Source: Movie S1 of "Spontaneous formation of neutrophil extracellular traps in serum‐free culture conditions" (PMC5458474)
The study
The authors purify neutrophils from the blood of healthy human volunteers, culture them with or without serum, and ask whether serum affects the formation of neutrophil extracellular traps (NETs), which are nuclear DNA and enzymes released outside the cell.

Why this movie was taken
It is one of a pair of time-lapse films, one with serum and one without, made to follow the kinetics in culture. By caption and file order this is the culture with 2% human serum, with no added stimulus mentioned; no label in the frames confirms it. It is a single field with red and green channels. The paper does not state the dyes used in the movies. Elsewhere it uses SYTOX Green, a DNA dye that cannot cross intact membranes, so green may be this dye; what red reports is unsure. The text describes a 5 h culture, but the movie's exact duration and frame interval are not given. No clock or scale bar is visible.

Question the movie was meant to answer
Do neutrophils kept in serum-containing medium change over time in shape or in DNA staining, and if so when and in how many cells?

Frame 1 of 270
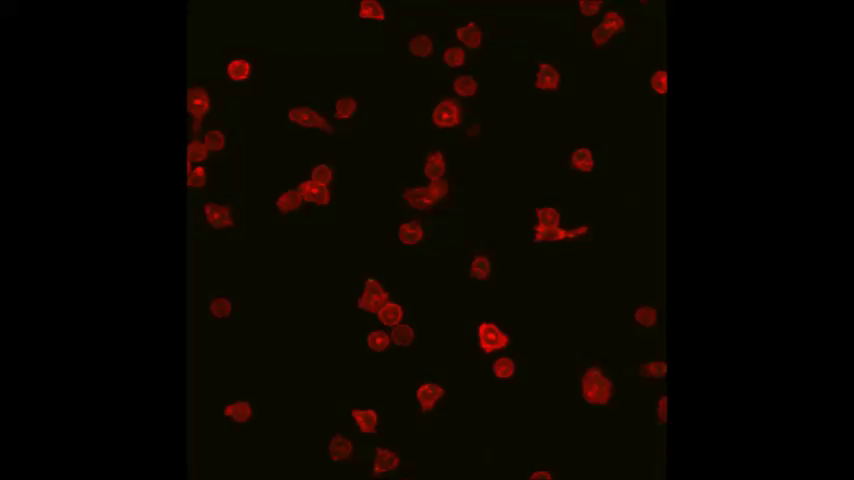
These are human blood neutrophils, short-lived phagocytes that hold a lobed nucleus, protease-filled granules and an actin cortex ready to drive crawling. Once they settle on a surface they can spread, polarise and migrate, and from there they may stay alive, die by apoptosis or release NETs. In NET formation as known from other work, granule enzymes such as elastase and changes to histones loosen the chromatin, the nuclear envelope breaks, and DNA escapes through a ruptured plasma membrane. An impermeant DNA dye, if that is the second channel, would report only that loss of membrane integrity. The film probes whether cells in what is probably 2% serum take this path without added stimulus.

At the start, the roughly 45 neutrophils appear intact: none shows a clear DNA-dye signal and no extracellular strands are visible. They are at mixed stages of attachment or activation, since many are still round while others are angular or elongated, and one has drawn out a long process beside its neighbour. The unidentified cell marker outlines the cell edge, spares a darker area that is probably nucleus, and often collects in one central spot, perhaps the centrosome–Golgi region. A single frame cannot show whether the elongated cells are crawling.

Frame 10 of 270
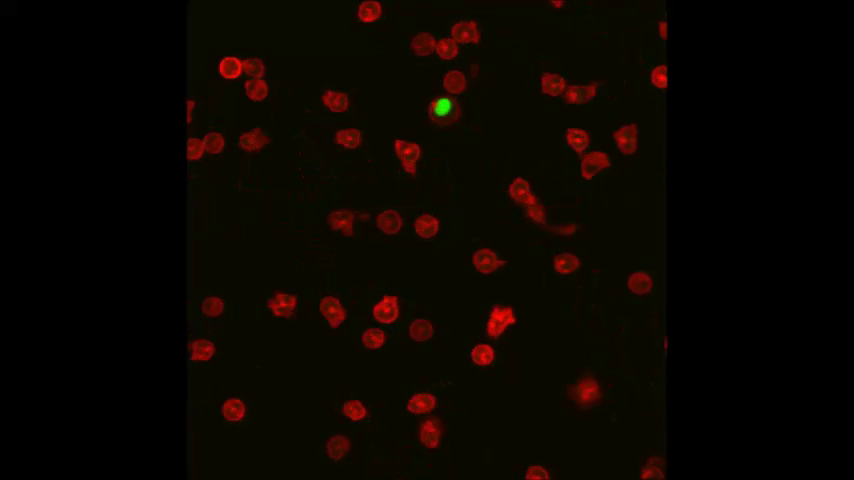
One neutrophil has lost its membrane barrier while nearly all its neighbours stay intact and many crawl. Until frame 7 this large, rounded cell kept a bright rim and central spot; by frame 9 the rim had dimmed, the spot had gone, and the probable DNA dye showed a separate-lobed nucleus. One frame later the dye fills a single, much brighter rounded mass. The dye has probably entered through a permeable plasma membrane, while the lobes merged or rounded up, although saturation could hide a gap between them. Loss of lobes fits early NET formation, but necrosis or late apoptosis could look similar. The DNA remains within the cell outline, so no NET is visible yet.

Among the others, the angular cells repeatedly remodel their edges and change neighbours, showing that many shapes at the start belonged to motile cells. Several round cells barely move. The long process persists as its cell stretches away, probably a rear still stuck to the surface.

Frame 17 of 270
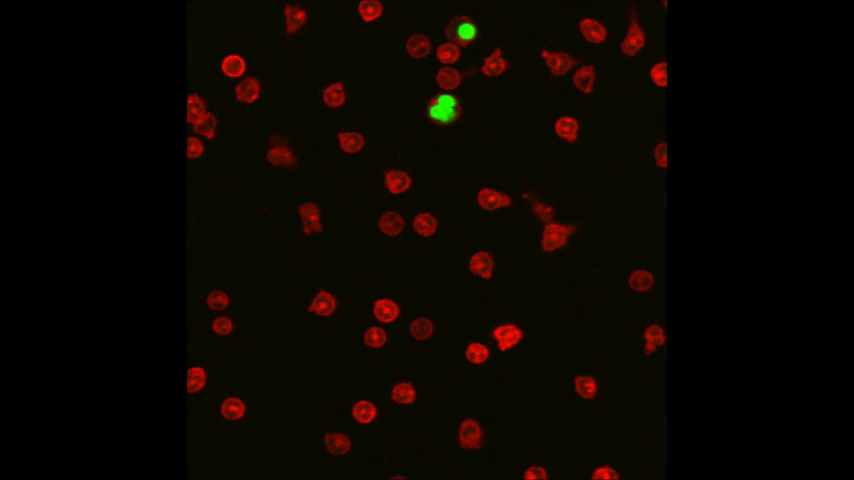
A second neutrophil has started the same death sequence, while chromatin in the first has spread abruptly beyond its compact nucleus. The first cell's DNA stayed a smooth sphere through frame 13, supporting true loss of lobes rather than a saturated gap. At frame 14 a second bulge appeared beside the sphere, and by frame 17 the DNA was a broad, knobbly mass of nearly twice the area, filling much of the cell. The nuclear envelope has probably ruptured, letting decondensed chromatin swell into the cytoplasm. This strengthens the case for NET formation over simple necrosis, but the DNA still lies largely within the cell outline.

The second cell was angular, with a central spot, at frame 10. By frame 15 it had rounded up, lost the spot and admitted dye to a lobed nucleus; one frame later its DNA was a single sphere.

Elsewhere, the two neutrophils beside the long process part. The brighter one crawls away, briefly tethered by a thin thread, and is clear by about frame 14. The process stays with the other, a stretched body that has grown dimmer and that another neutrophil now meets. Both stay dye-negative, so the pull broke neither membrane for long.

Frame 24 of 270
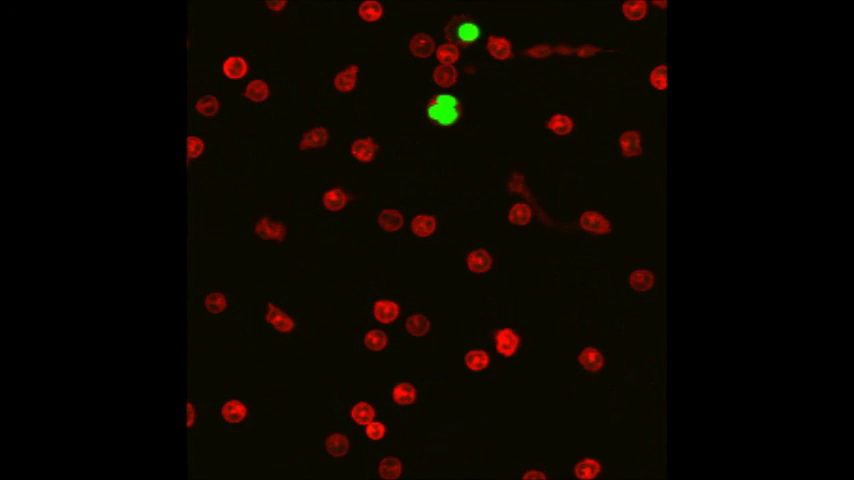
The second dying neutrophil stays longer at the compact stage: its DNA remains a single smooth sphere from frame 17 to 24, already longer than the first cell held that form before its chromatin spread, although the sphere widens by about 30% in area. Its surrounding cell marker fades, probably as contents leak through the permeable membrane. The first cell's chromatin still fills much of the cell and widens slowly, so neither cell shows an obvious NET. No other neutrophil becomes dye-positive, which suggests isolated deaths rather than a spreading wave.

Living cells keep crawling, and some deform strongly. A neutrophil near the upper dead cell puts out several processes, then draws into a thin, beaded strand, perhaps with its nuclear lobes strung along it. Beside the dim, tailed cell, a brighter neutrophil reaches the far end of the tail by frame 19 and lingers there. The curved strand between them is the dim cell's own process, present since the start, and it lengthens as that cell's body moves the other way. Neither strand takes up the dye, so they are probably membrane and cytoplasm rather than extracellular DNA.

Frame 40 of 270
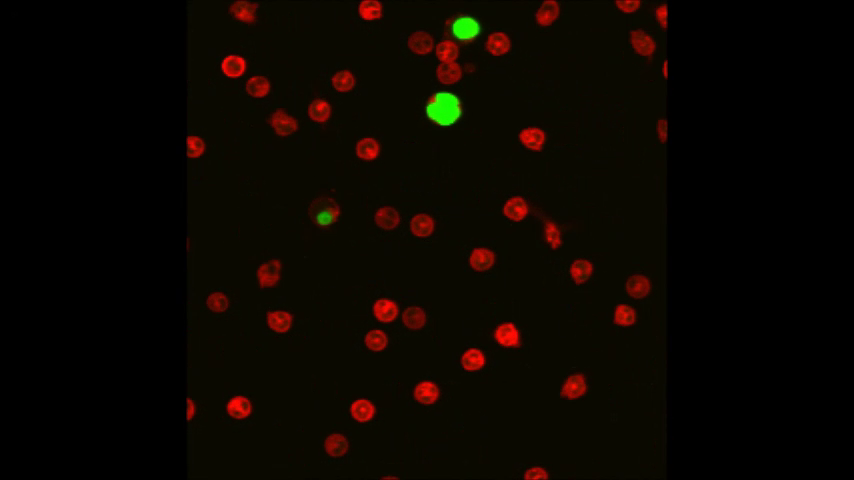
A third neutrophil has lost its membrane barrier, while most of the others stay intact and many still crawl. By frame 37 it was rounded and dim, beside another neutrophil that then crawled away unharmed; dye enters at frame 38, and by frame 40 it marks one small, off-centre DNA mass in a swollen, faded cell. Its lobes seem already compacted by the time dye appears, and contact with its neighbour may be coincidental.

The second cell's smooth DNA sphere keeps widening, by about half in area since frame 24, while the first cell's chromatin fills in toward the cell edge. Both fit continuing decondensation, though brighter dye could exaggerate it. No extracellular strands appear.

The beaded strand shortened into a compact crawling cell by frame 27, so it was a living neutrophil. The dim, tailed cell slides behind its round neighbour by about frame 30, then turns back along its own strand and is a ragged, dye-negative body on the far side of that neighbour by frame 40, still trailing a strand. Such a reversal suggests a motile cell, although recoil of the strand may have helped.

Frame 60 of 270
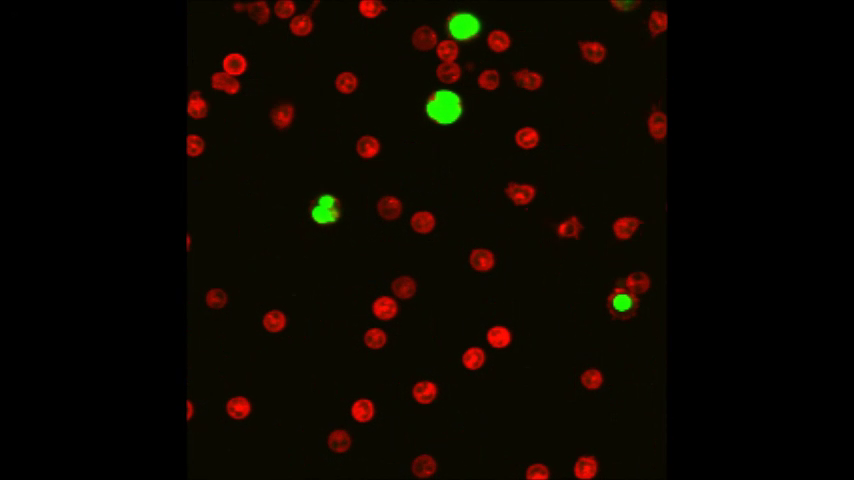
A fourth neutrophil has entered the death sequence, and chromatin in the third has burst out of its compact nucleus. The fourth was still angular and dye-negative at frame 50, touching a round neighbour; by frame 53 the dye marks a dim, elongated, lobed nucleus, and by frame 55 one bright sphere inside a ragged, fading cell. This repeats the order of membrane leak, then loss of lobes, and its neighbour stays dye-negative.

In the third cell, a second DNA mass appears at frame 43, where no stain had shown although dye had been reaching the compact nucleus for five frames. It brightens quickly and the two masses then persist as a knobbly whole. Chromatin has therefore probably escaped through a break in the nuclear envelope, as in the first cell, although a late-staining lobe cannot be excluded. The second cell's DNA sphere widens further, but no strands emerge. A cell at the upper edge, faintly stained since about frame 54, is probably a fifth.

Most neutrophils remain intact, and many crawl. The dim, tailed cell loses its strand and rounds up; its footprint then approaches that of its neighbours and it shows a marker-free centre like a nucleus, so it is probably a whole neutrophil that keeps changing direction.

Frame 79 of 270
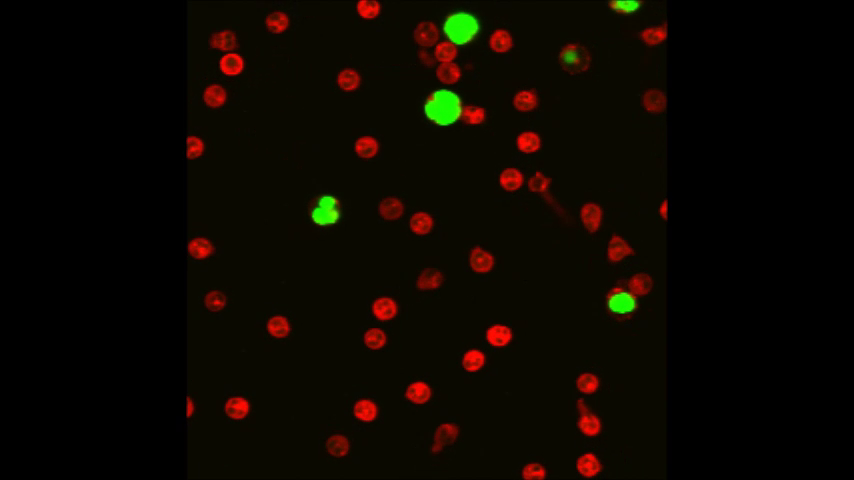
The neutrophil death sequence has begun in a sixth cell, and the fourth cell's chromatin has decondensed further. The sixth cell was angular at frame 60 and had largely rounded by about frame 69. It pushed out a brief knob around frames 70–71, was round again by 73 and stayed dye-negative until then. By frame 76 faint DNA dye had entered a nucleus that still looked lobed; by frame 79 the dye marks one hazy, compact mass in a swollen cell with fading marker. Rounding thus came before membrane leak, then lobe loss, as in the second cell. The fourth cell's sphere enlarged by about 40% in a single step between frames 72 and 73, probably another nuclear envelope break.

The cell at the upper edge has brightened, confirming a fifth permeable cell: patchy stain at about frames 61–64 became one broad mass by frame 68. The third keeps its knobbly DNA outline. No DNA strands appear.

Most neutrophils remain intact. The dim, dye-negative cell reverses course while trailing a new tail, supporting active crawling.

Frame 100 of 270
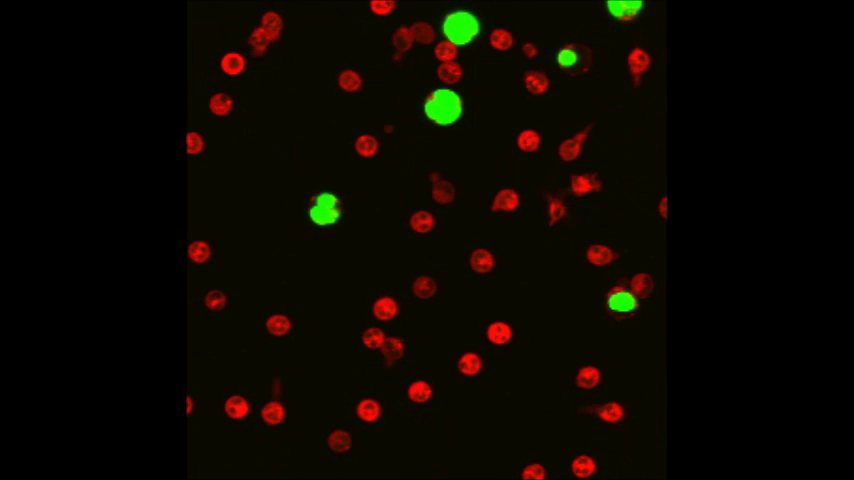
The fifth permeable neutrophil, at the upper edge, is shifted further into view rather than clearly changing its chromatin. A crawling neighbour reaches it at frame 98, when its visible DNA briefly shrinks; by frame 100 the DNA reaches much deeper into view but is only about a sixth wider, and its marker-rich patch has swung round the edge. The crawler has probably pushed or rolled it, so this is no evidence for a sudden nuclear rupture. The sixth cell's hazy nucleus condensed into a bright, off-centre sphere by frame 83 and has held that form since, widening slowly within a swollen, faded outline with a spotted rim. The third cell's knobbly DNA mass also broadens, and no strands emerge.

No seventh cell admits dye, so death remains sporadic while many survivors crawl.

The dim, tailed cell stretches its tail through frame 93. Another neutrophil meets it at about frame 96, and it then runs back along its own tail, becoming a ragged body near the tail's far end by frame 100. Crawling explains its repeated reversals, although tail recoil may have added to this quick return.

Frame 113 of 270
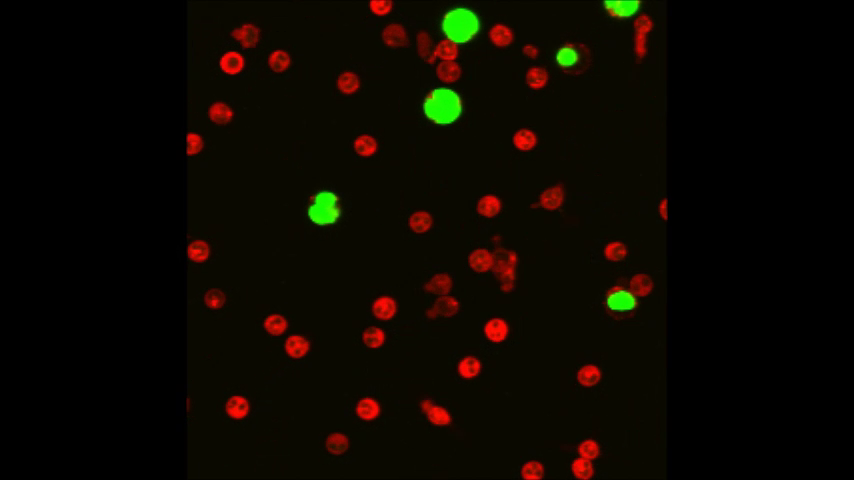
Motility dominates this interval: no seventh neutrophil admits the DNA dye, and the six permeable cells change only slowly. The sixth keeps its compact sphere and the third its knobbly mass, each widening by no more than about a sixth. The fifth still lies across the edge of view and shifts there, so its DNA size cannot be judged. No strands emerge.

Two neutrophils below the field's centre show that being round can be a reversible pause. Each extends a faint process, then moves its body along it; one reaches and passes a quiet neighbour. Such processes are therefore leading protrusions, probably driven by actin assembly, so a thin extension is not always a stuck rear.

The ragged, dye-negative tailed cell advances with a lengthening tail until about frame 112. By frame 113 the tail has gone, and the cell overlaps a dim neutrophil that crawled toward it with a trailing knob. This could be contact or engulfment; fusion is not shown. Two other dim cells also meet nearby, too few to infer attraction.

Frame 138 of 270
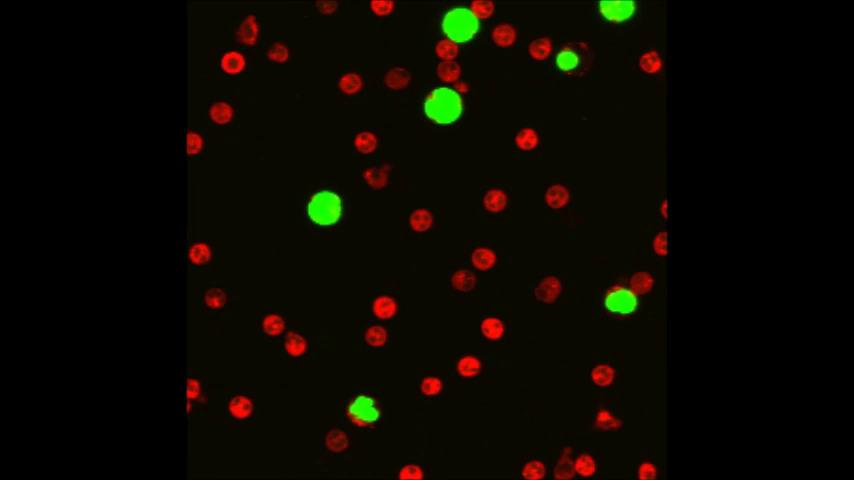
A seventh neutrophil has lost its membrane barrier. It was still round, with a bright marker, at frame 117; by frame 121 the marker had dimmed and faint dye had entered, and by frame 123 the dye showed separate nuclear lobes. Marker loss and dye entry together point to a sudden membrane leak. The lobes then brighten and swell, roughly doubling the stained area by frame 127, but remain distinguishable at frame 138. Chromatin here seems to swell without first gathering into one sphere, though brighter dye exaggerates the gain.

The third cell's knobbly DNA mass broadens and smooths, becoming one large, nearly round mass by frame 134, so chromatin that escaped abruptly goes on spreading slowly. The fourth cell's DNA also widens, by about 40%, mainly after frame 127, while the sixth stays compact. No strands emerge.

Most neutrophils remain dye-negative and many crawl. The ragged cell and the dim cell separate by frame 115, making engulfment or fusion unlikely. A crawler touching the seventh cell at frame 134 has left by frame 138.

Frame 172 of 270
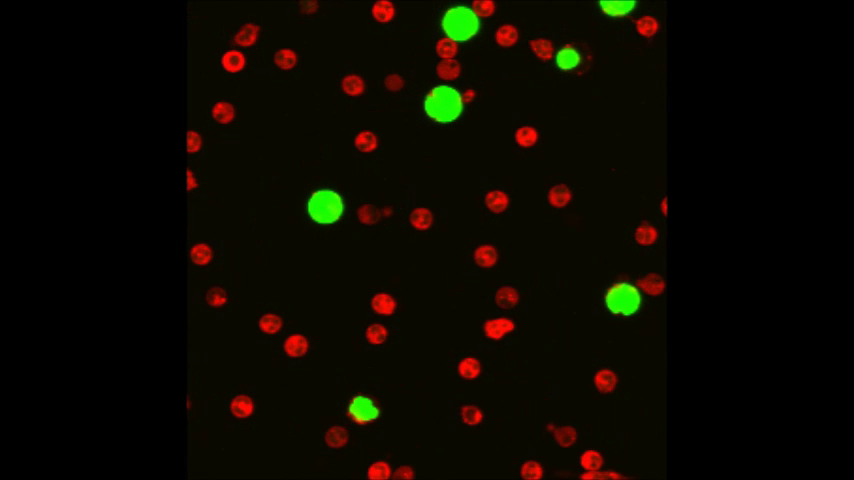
No new neutrophil loses its membrane barrier here, so death stays limited to seven cells while the survivors show how crawling switches on and off. In the seventh cell the DNA hardly grows and keeps a knobbly outline, so its quick early swelling has paused. The fourth dead cell, near the right margin, gains another 40% or so in DNA area but develops a notch. Its DNA had already been a single sphere, so this is probably uneven swelling rather than unmerged lobes. The sixth retains its compact sphere, so membrane leak need not be followed quickly by chromatin spread. No strands emerge.

Several dim crawlers carry a knob that stays behind as they turn, probably a uropod, the myosin-contracted rear of a polarised neutrophil. One brushes a brighter cell around frames 149–155 and continues past it; that cell elongates by frame 172, but had already grown angular before contact. Another dim cell, quiet through frame 155, moves with a knob past its round neighbour, then is round again by frame 172, supporting rounding as a reversible pause.

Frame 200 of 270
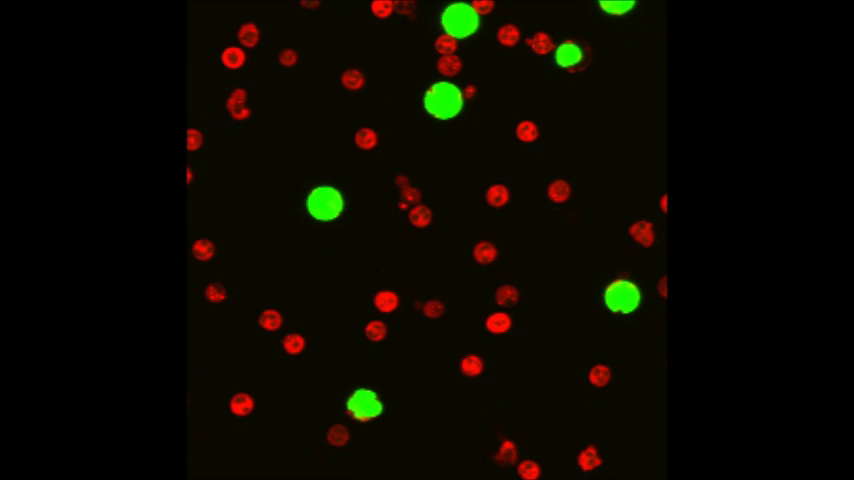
Membrane failure remains limited to seven neutrophils, while survivors explore both living and dead neighbours without visibly clearing the dead. A dim crawler beside a dead cell reaches its edge by frame 177, passes around it and leaves by frame 186, its probable uropod trailing; by frame 200 it has also passed two living neutrophils. The DNA mass stays intact, so this is contact without visible uptake, and one encounter cannot show attraction.

Activation also remains reversible. A dim, round cell in the upper half spreads by frame 181 and crawls past one neighbour to another. A brighter one near the left margin throws out ragged protrusions, probably actin-driven, yet moves little, so spreading need not produce migration. The cell elongated at frame 172 is compact again by frame 200. All stay dye-negative.

In the seventh cell, the knobbly DNA mass widens, consistent with continuing decondensation; the sixth cell's sphere grows slightly. No strands emerge.

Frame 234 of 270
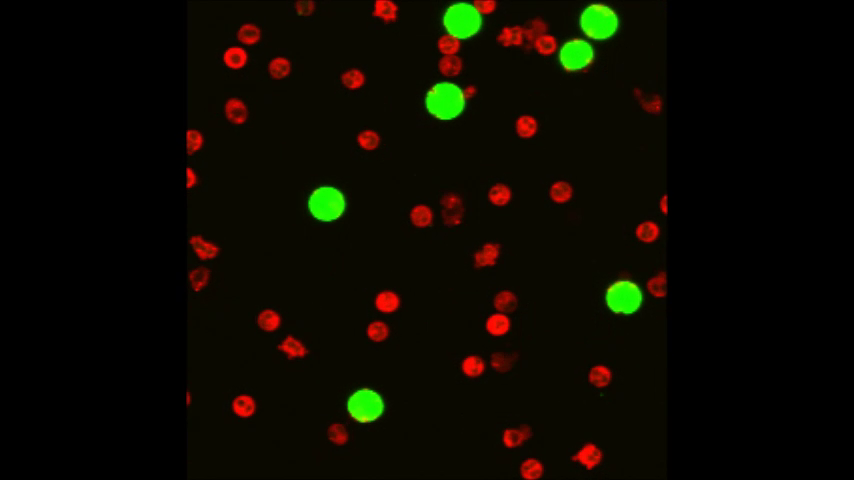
The chromatin of the sixth neutrophil is finally decondensing, so its compact stage was a long delay rather than a different outcome. Its DNA sphere, which had only crept wider since frame 83, now widens faster, by more than half in area, until it nearly fills the cell outline; this remains gradual, unlike the abrupt spread in the first and third cells. The seventh cell's knobs smooth out, mainly between frames 211 and 217, completing lobe merger. All seven confirmed dead cells now hold broad DNA masses, yet none shows strands, so swelling has not become an obvious NET. The fifth shifts fully into view by frame 217, presumably displaced passively. No further neutrophil takes up dye.

Survivors remain reversibly active. A round cell near the centre turns ragged by frame 217 after a crawler touches it, but another does so without obvious contact, so contact is not clearly the trigger. A ragged cell near the right margin rounds up. Above the centre, a dim cell flattens thinly, then passes its neighbour, staying dye-negative.

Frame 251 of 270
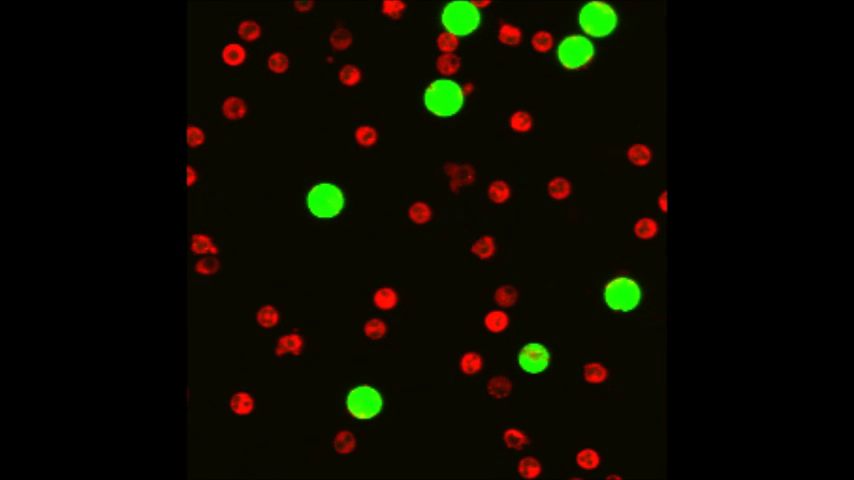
An already dead neutrophil enters the field and is carried through it, bringing the confirmed permeable cells to eight without showing a new membrane leak. It appears at the right margin at frame 235 and then glides diagonally, covering nearly its own diameter per frame between frames 241 and 251. It stays round, with no leading protrusion or trailing uropod, so it is probably detached and carried by fluid movement. Its neighbours, living and dead, hold their places, presumably because they adhere better. Its DNA fills most of the cell but spares a marker-rich patch, perhaps cytoplasm not yet invaded by spreading chromatin.

The seven earlier dead cells keep broad DNA masses without strands, and no resident neutrophil becomes permeable.

Survivors still switch states: the ragged cell near the lower right margin rounds up by frame 243, and the dim crawler below the centre leaves its neighbour and rounds up. The thinly spread one above the centre keeps remodelling its edge, staying dye-negative.

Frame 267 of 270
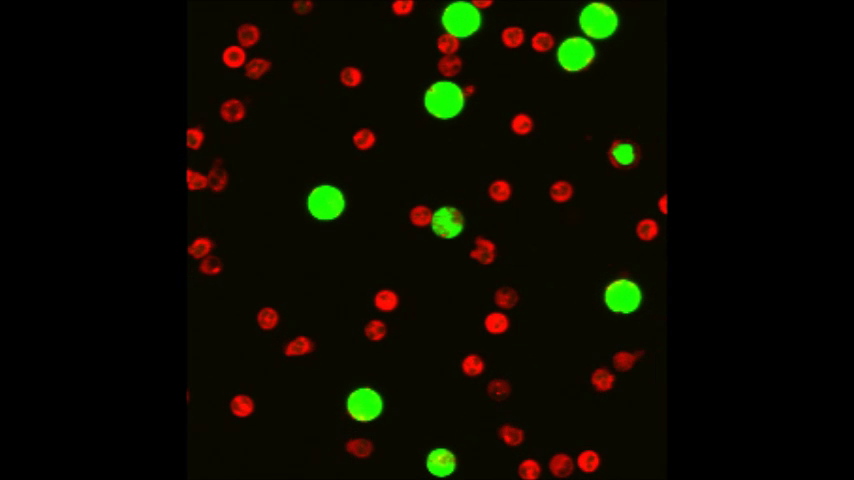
Two active neutrophils lose their membrane barrier within a few frames of each other, bringing the confirmed permeable cells to ten. The thinly spread cell above the centre rounds up by frame 256 and admits faint dye by frame 258. By frame 259 the DNA dye marks a small compact nucleus and a fainter haze across the cell, perhaps cytoplasmic RNA or escaping chromatin. By frame 263 patchy stain fills the cell, probably chromatin freed by nuclear envelope rupture, about as soon after the leak as in the first and third cells. The cell also shifts by about two of its own diameters, coming to lie against a round neighbour, probably passively.

The second, near the right margin, draws out a long process, retracts it by frame 258 and leaks by frame 261. Its DNA is a compact sphere, turning angular by frame 267. Vigorous movement can thus immediately precede death, though most crawlers survive: one dim cell passes several neighbours dye-negative.

The carried dead cell drifts to the lower edge, its marker-rich patch rotating, supporting detachment. No strands emerge.

